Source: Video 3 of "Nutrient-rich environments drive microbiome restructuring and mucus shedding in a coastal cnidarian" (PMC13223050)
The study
The author keeps polyps of the sea anemone Nematostella vectensis in artificial seawater, either plain or enriched with dissolved nutrients (R2A broth as a complex source, or peptone as a protein source), and examines the bacteria living on the animals, the animals' behaviour and their population growth.

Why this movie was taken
To look at bacteria associated with the outer surface of a polyp and its ectodermal mucus layer. The sample is stained with SYBR Gold, a nucleic acid dye used here to show bacteria, and viewed by epifluorescence microscopy; brighter yellow-green means more stain. Single panel. Which medium this polyp was kept in is not stated. Frame interval, total duration and scale are not given, and no clock or scale bar is visible in the frames supplied. Many frames are repeats.

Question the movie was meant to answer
Where is the stained material relative to the polyp, and does its distribution change during the recording?

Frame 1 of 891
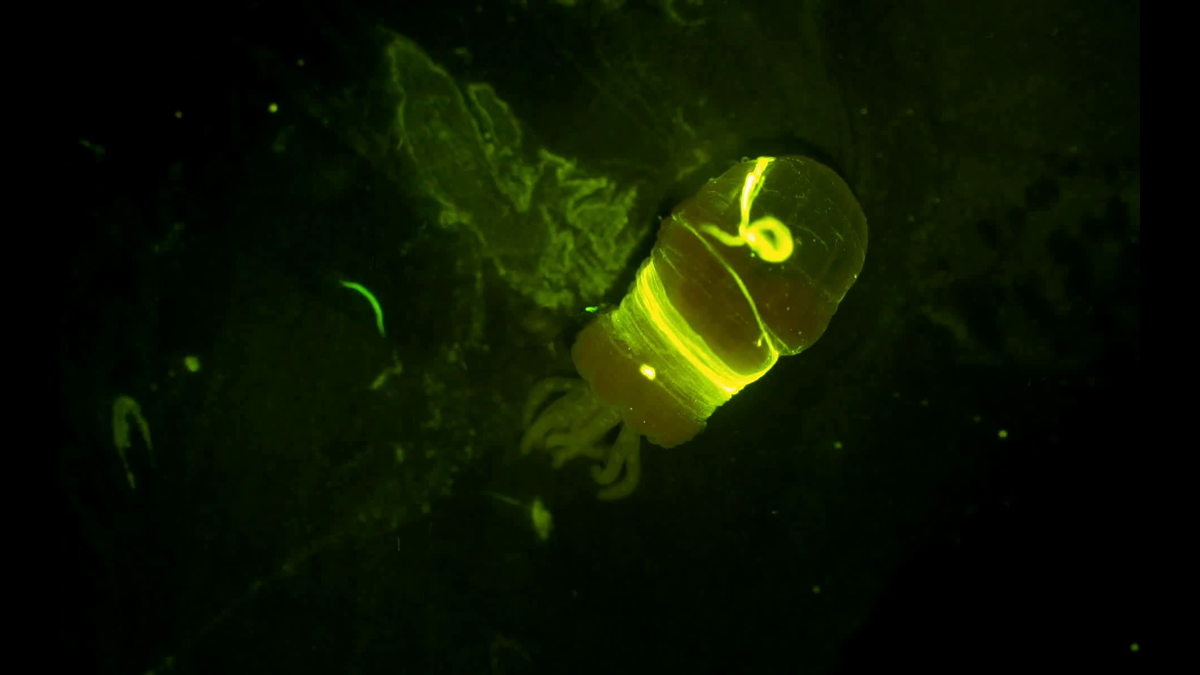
The polyp is a two-layered animal: an outer ectoderm and inner gastrodermis separated by mesoglea, enclosing a gut that opens at a single mouth ringed by tentacles. Its ectoderm secretes mucus, which traps particles and houses bacteria. In cnidarians generally, cilia, muscular contraction and mucus shedding can move or remove this layer. Gastrodermal muscle works against fluid in the gut to shorten, bend and constrict the column. SYBR Gold binds nucleic acid, so the movie asks where bacteria-bearing material sits and whether the animal redistributes it.

At the start the polyp is short and stout, with the tentacles extending beyond the oral end and the rounded foot (physa) opposite; the column is probably partly contracted. Stain is concentrated in a pleated belt around the mid-column, a thinner strand in a furrow nearer the foot, and a coiled cord on the aboral part. Tentacles and bare column are much dimmer, so the stain does not coat the animal evenly. The belt is probably mucus loaded with bacteria and gathered into folds, although released host DNA or nucleic acid in shed cells could contribute, and single bacteria are not resolved. A crumpled, faintly stained sheet beside the polyp may be previously shed mucus, but its origin was not filmed.

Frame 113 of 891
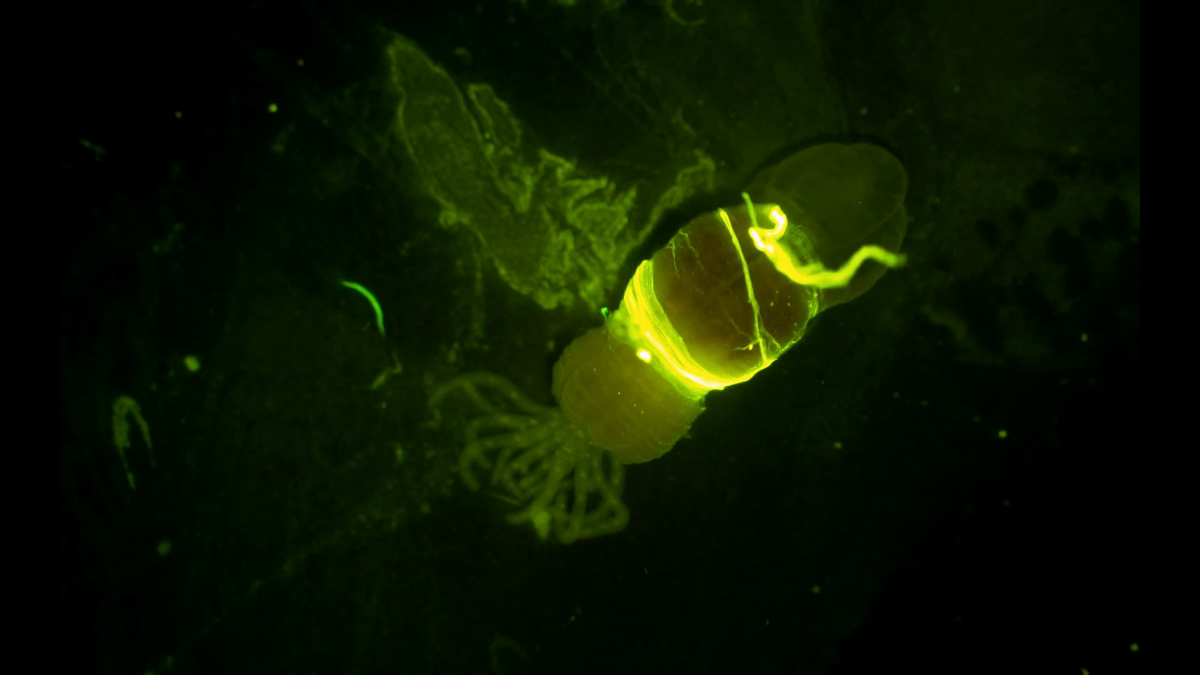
The polyp is pumping its foot in and out and working its body through the stained mucus, so the coat is pushed back and forth rather than stretching with the animal. About every 18 frames, some four times in all, the mid-column narrows and a smooth, almost unstained bulb pushes out aborally past the coiled cord, then partly draws back. The belt answers each pulse, fanning into pleats and closing to a narrow band beside the bright clump; once a sharp waist folds the column there. During the later pulses the cord's loop opens abruptly, leaving it crumpled at one end and trailing over the bare foot. The oral column also swells clear of the belt and the tentacles spread.

Circular muscle squeezing gut fluid toward the foot probably drives this, with the mucus yielding as a loose sleeve. The waist could be muscular constriction, the sleeve's own grip, or both. On the side facing the crumpled sheet, a thick stained strand lifts off the body wall as an arch between belt and cord, so the coat is already partly free there. The thinner strand stays on a bulging column, so it is a surface strand rather than something tied to a fixed furrow. The belt has not detached.

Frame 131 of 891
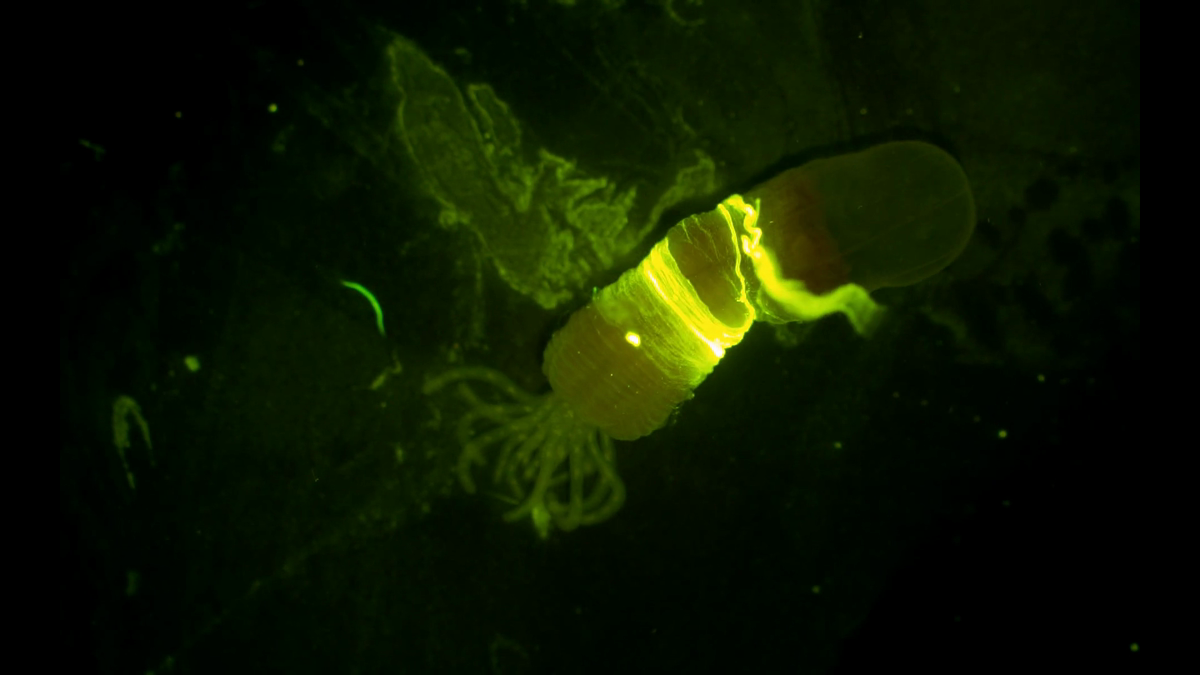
Another peristaltic squeeze is moving toward the foot and extends it well beyond the stained coat. The foot first swells behind a small terminal knob, then abruptly becomes a long, smooth, nearly unstained cylinder as the bulging mid-column narrows and shortens. Circular muscle is probably forcing gut fluid aborally. The earlier waist at the belt has largely smoothed out, so the narrowing follows the moving body and is probably mainly muscular rather than the mucus's grip.

The belt and surface strand draw together, the coiled cord crumples against the strand, and its free tail swings off the side. A fine speckled film briefly visible over the foot gathers with them. Darker column tissue now lies aboral to the strand, consistent with the body sliding through it, although internal contents could also have shifted. Orally, the belt's pleats open into a thin fibrous sheet, widening its gap from the bright clump. The stain is being redistributed, but the coat remains on the animal.

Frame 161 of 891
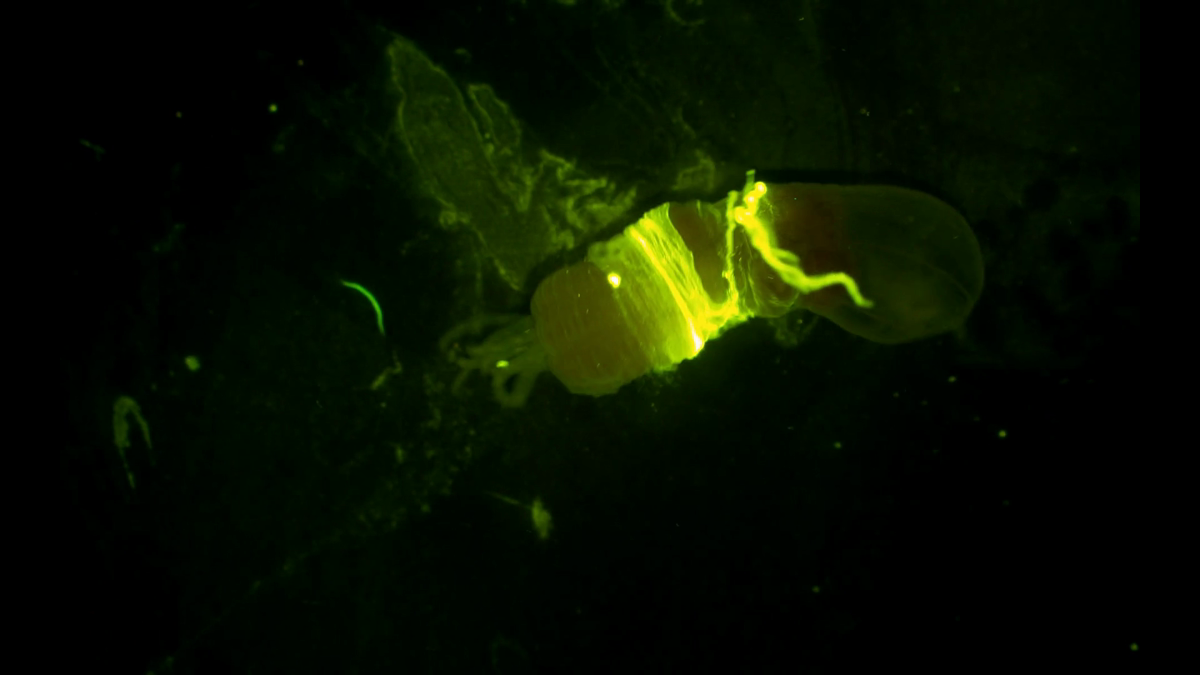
The polyp is repeating its peristaltic squeeze, and the stained mucus moves back and forth with each cycle. Twice the foot draws in to a swollen base with a terminal knob while the mid-column broadens; each time it then fills into a smooth, nearly unstained cylinder. This fits circular muscle shuttling gut fluid along the body. The belt and strand spread apart as the column swells and close again as it narrows, so this gathering is largely reversible rather than net displacement. Fine stained threads spanning the gaps suggest a stretchy mucus network linking the bands. The cord's tail shifts over the foot, but its knotted end stays by the strand.

Late on, the tentacles draw in quickly and the column bends, crowding belt and strand together on its inner side. A stained clump that had been at the tentacle tips stays behind, probably stuck to the substrate, while a smaller bright speck is held among the withdrawn tentacles.

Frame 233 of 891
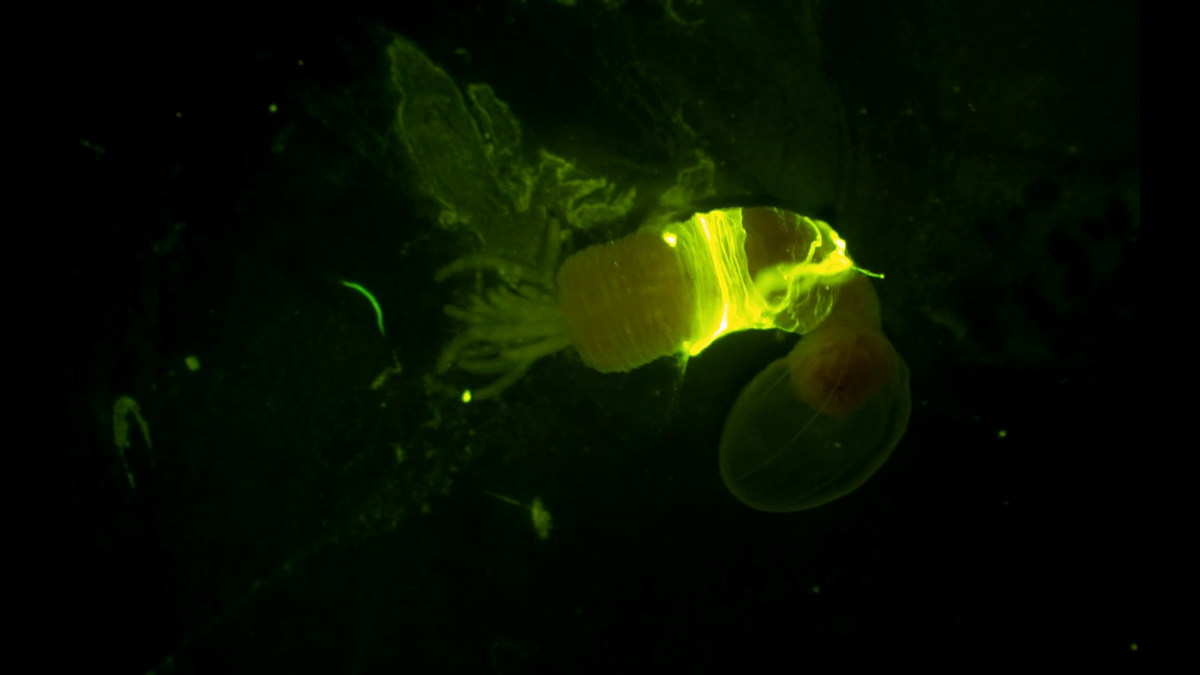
The polyp keeps running peristaltic waves into its foot, but now also bends, so the body moves more than the stained coat does. About four more times, at intervals of roughly 16 frames, a constriction cuts off a terminal bulb that shrinks as the foot behind it fills; by the end the foot is a large, thin-walled balloon hooked sideways below a narrow neck. Circular muscle probably supplies the pressure, and uneven longitudinal contraction the bend. A dark, rounded mass now sits inside the balloon's base, probably mesenteries or gut contents pushed aborally, so darker tissue beyond the strand need not mean the sleeve slid.

The tentacles spread again and the oral column lengthens almost free of stain, while the belt stays at mid-column. The tentacles leave behind the bright speck they had carried, which comes to rest on the substrate. The belt's bright clump shifts from the column's face to its edge, suggesting twisting or circumferential slip. The cord's tail, which had lain over the foot, folds back toward the belt late on, while fine threads still drape over the aboral column. The mucus is being rearranged and gathered, but not shed.

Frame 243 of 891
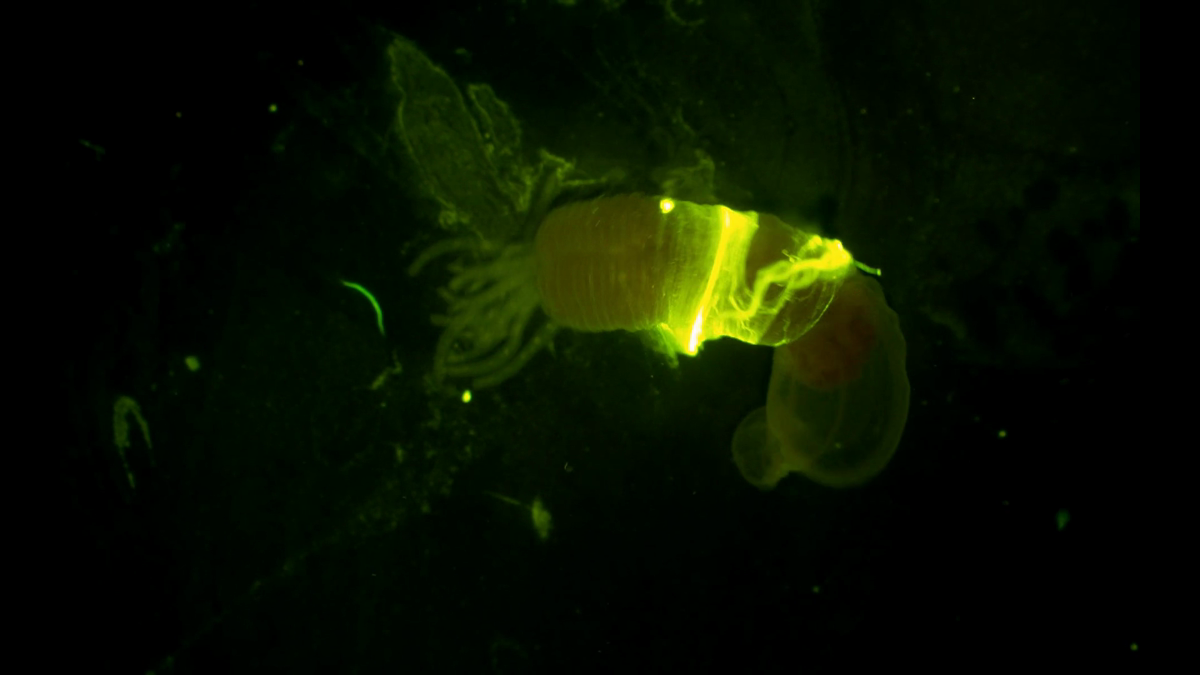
The polyp sends its constriction down the foot, so the large balloon is divided and mostly refilled from its base. The neck beside the stained sleeve first widens, then a tight waist appears farther out and pinches off a small terminal bulb. The bulb shrinks as the foot above it lengthens and broadens, so gut fluid probably leaks back through the waist as circular muscle squeezes toward the tip. The dark internal mass stays near the foot's base but changes shape with the flow, supporting soft contents such as mesenteries rather than a surface deposit.

The oral column also extends and straightens, carrying the tentacles forward, while the sleeve's aboral knot barely moves. The belt loosens between its bright clump and densest band, and a filmy flap lifts from its inner side. The cord, after briefly flopping off the column, lies as a zigzag bridging belt and knot. The mucus is locally unfolded and re-draped, but remains on the mid-column, leaving the moving foot nearly bare.

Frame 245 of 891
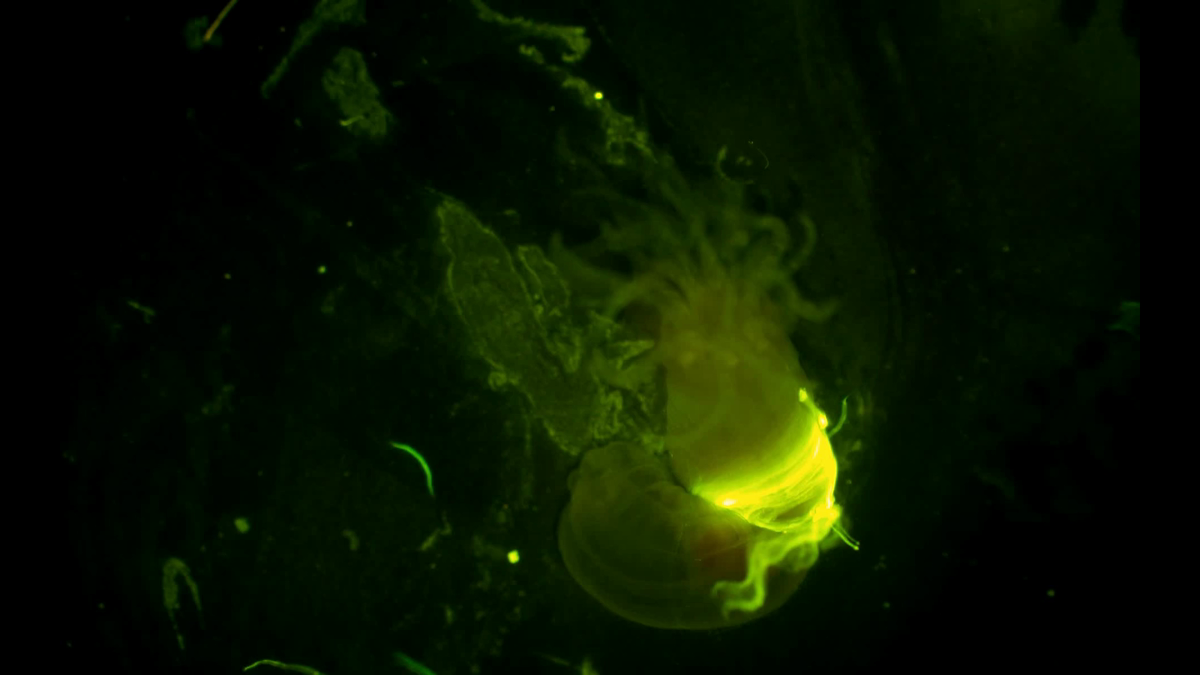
The polyp has swung its body about a quarter turn and folded its foot tightly against the column, carrying the stained coat with it. The surrounding debris keeps its orientation, so the animal itself turned, and the bend stays on the same side. The change appears in a single step, so the recording probably skipped time and neither speed nor path can be read from it.

The foot's waist and terminal bulb are gone, leaving one broad, dim sac, so gut fluid has probably re-entered the foot as the circular muscle there relaxed. Stronger longitudinal contraction on the inner side could hold the fold.

The belt still encircles the mid-column, pinched together in the crease and fanned into pleats on the outer side. It lies closer to the aboral knot, while the cord, which had bridged the two, now drapes over the foot. The mucus has been refolded and dragged along, not visibly shed.

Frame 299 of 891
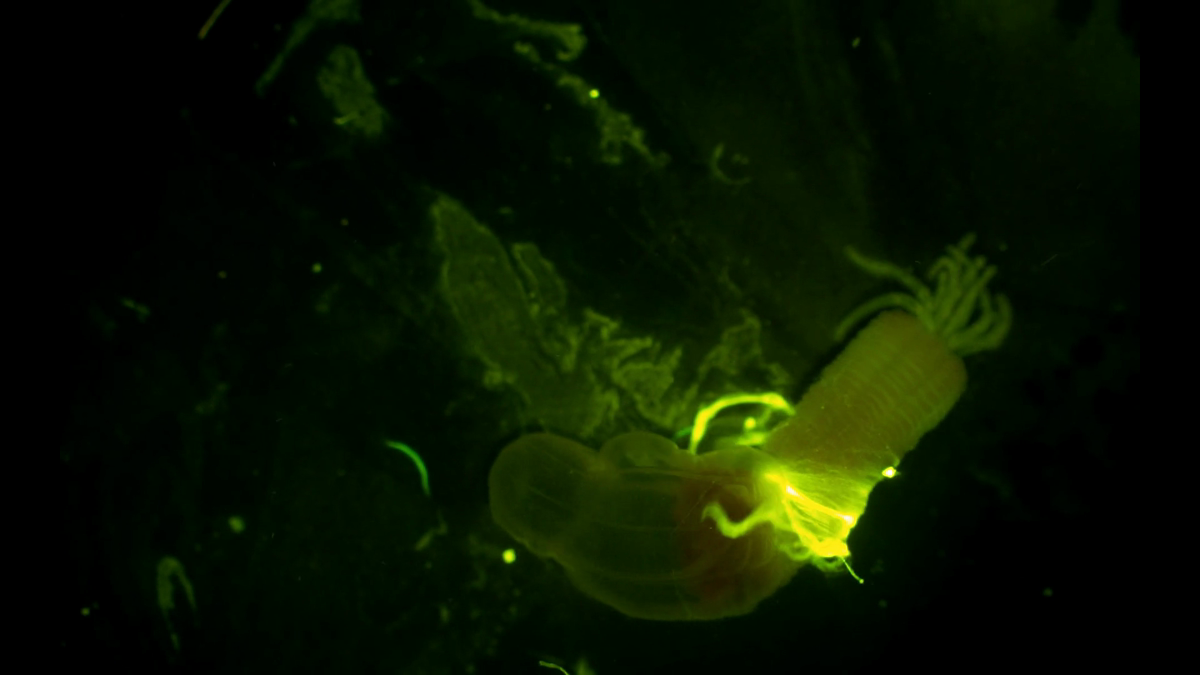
The polyp opens its tight fold, swinging the oral column away from the foot and pulling against a coat that follows only partly. The oral disc and spread tentacles first tilt into view, then the column leans away and extends. It next shortens into close transverse wrinkles with its tentacles bunched, as expected when longitudinal muscle shortens the body wall, and partly re-extends by the end. The foot straightens into a smooth sac, and constrictions again cut off a rounded terminal lobe, re-form near the dark internal mass and pass toward the tip, so peristalsis has resumed. The dark mass stays at the foot's base.

Unfolding exposes a thick, stained loop arching off the inner side of the bend, close beside the crumpled sheet. It is probably the strand that arched off the sheet-facing side early in the recording, since it lies at nearly the same place relative to the sheet; the coat there is partly lifted rather than pinched against the wall. On the outer side, the belt narrows into threads converging on the waist, while its bright clump rides along the column's edge. The crumpled sheet stays behind. The sleeve is loosening locally but remains attached.

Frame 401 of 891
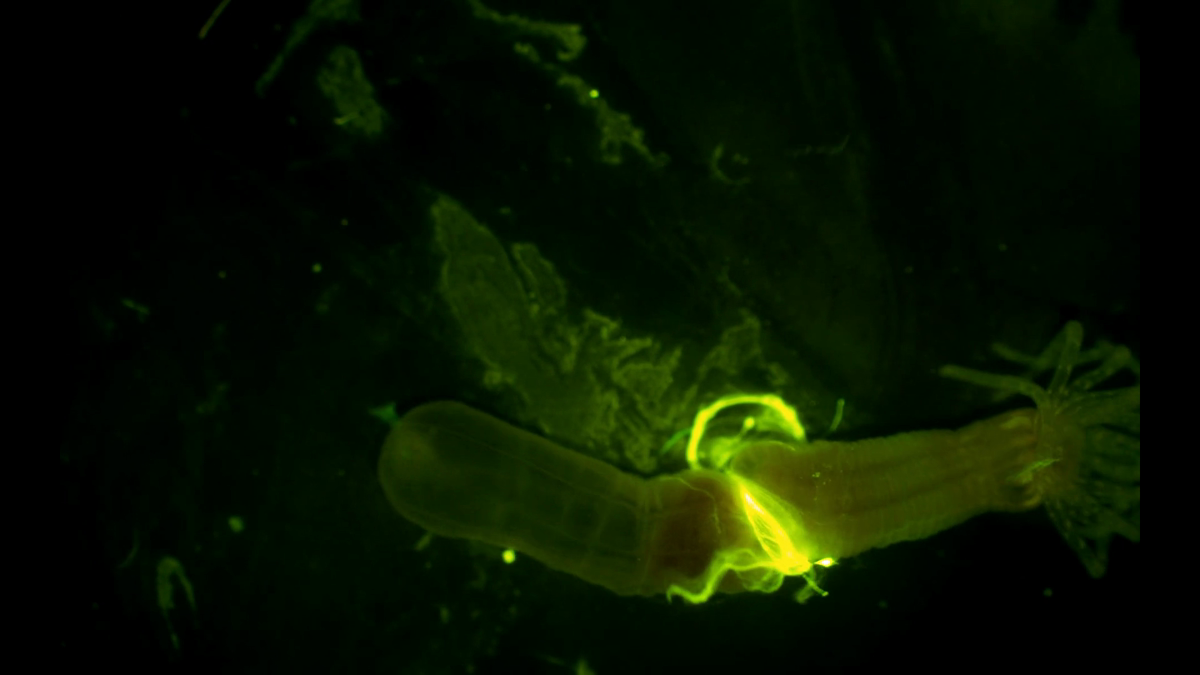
The polyp straightens from its bend and lengthens at both ends while peristaltic waves keep running to the tip of its foot. About every 18 frames a constriction forms next to the dark mass, travels toward the tip and pinches off a bulb that shrinks to a small knob before the next begins; about five such waves pass. Every one runs tipward, so circular muscle is probably squeezing fluid out of the foot's base, with some leaking back past the waist. Between waves the foot fills into a long, smooth cylinder, and it is longest near the end. The oral column is broad at first, then narrows and extends later; its wrinkles smooth out and lengthwise lines appear, probably mesentery attachments. The tentacles open around the exposed oral disc only late.

The belt closes on its bright clump, so the fan between them is gathered again. The arched loop hardly moves as the column swings past, suggesting a tether to the substrate or sheet, though that attachment is not visible. The cord's tail flips between the face and the outer side of the foot. A short stained fibre drifts in and reaches the oral disc, but ingestion is not shown.

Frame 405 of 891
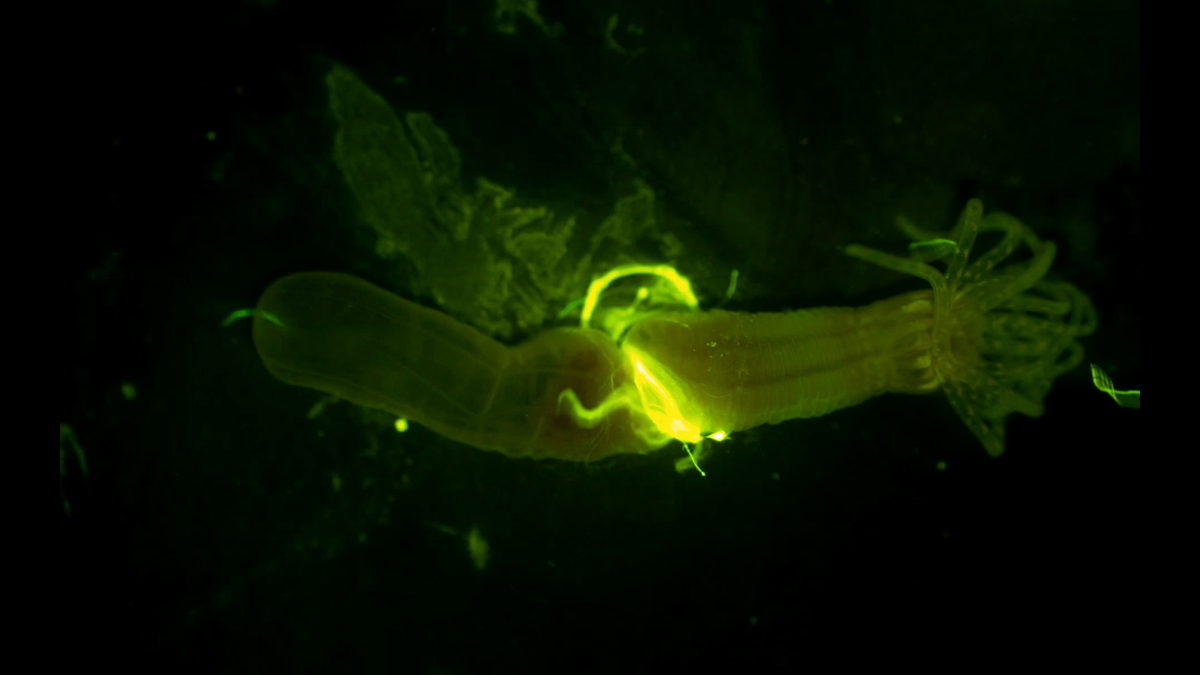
The polyp carries its next constriction from the foot's base toward the tip, and a stained cord moves while the main coat stays put. The change comes in a single step and the whole field shifts too, so the view was moved and probably some time was skipped. Measured against the crumpled sheet, the column beyond the dark mass has widened, the crease lies nearer the tip, and the smooth foot reaches slightly farther out. This is what another tipward wave would produce, with circular muscle probably pushing gut fluid aborally.

The cord's tail swings from the outer edge onto the column's face, over the dark mass, while its base stays by the belt. It is loosely attached, so body movement or water flow could flip it. Loop, belt and clump barely move relative to the sheet, but neither does the nearby column, so this hardly tests the suspected tether.

The fibre at the oral disc is gone from there, and a similar one lies among the curling tentacles; they may be the same fibre, so swallowing is not supported.

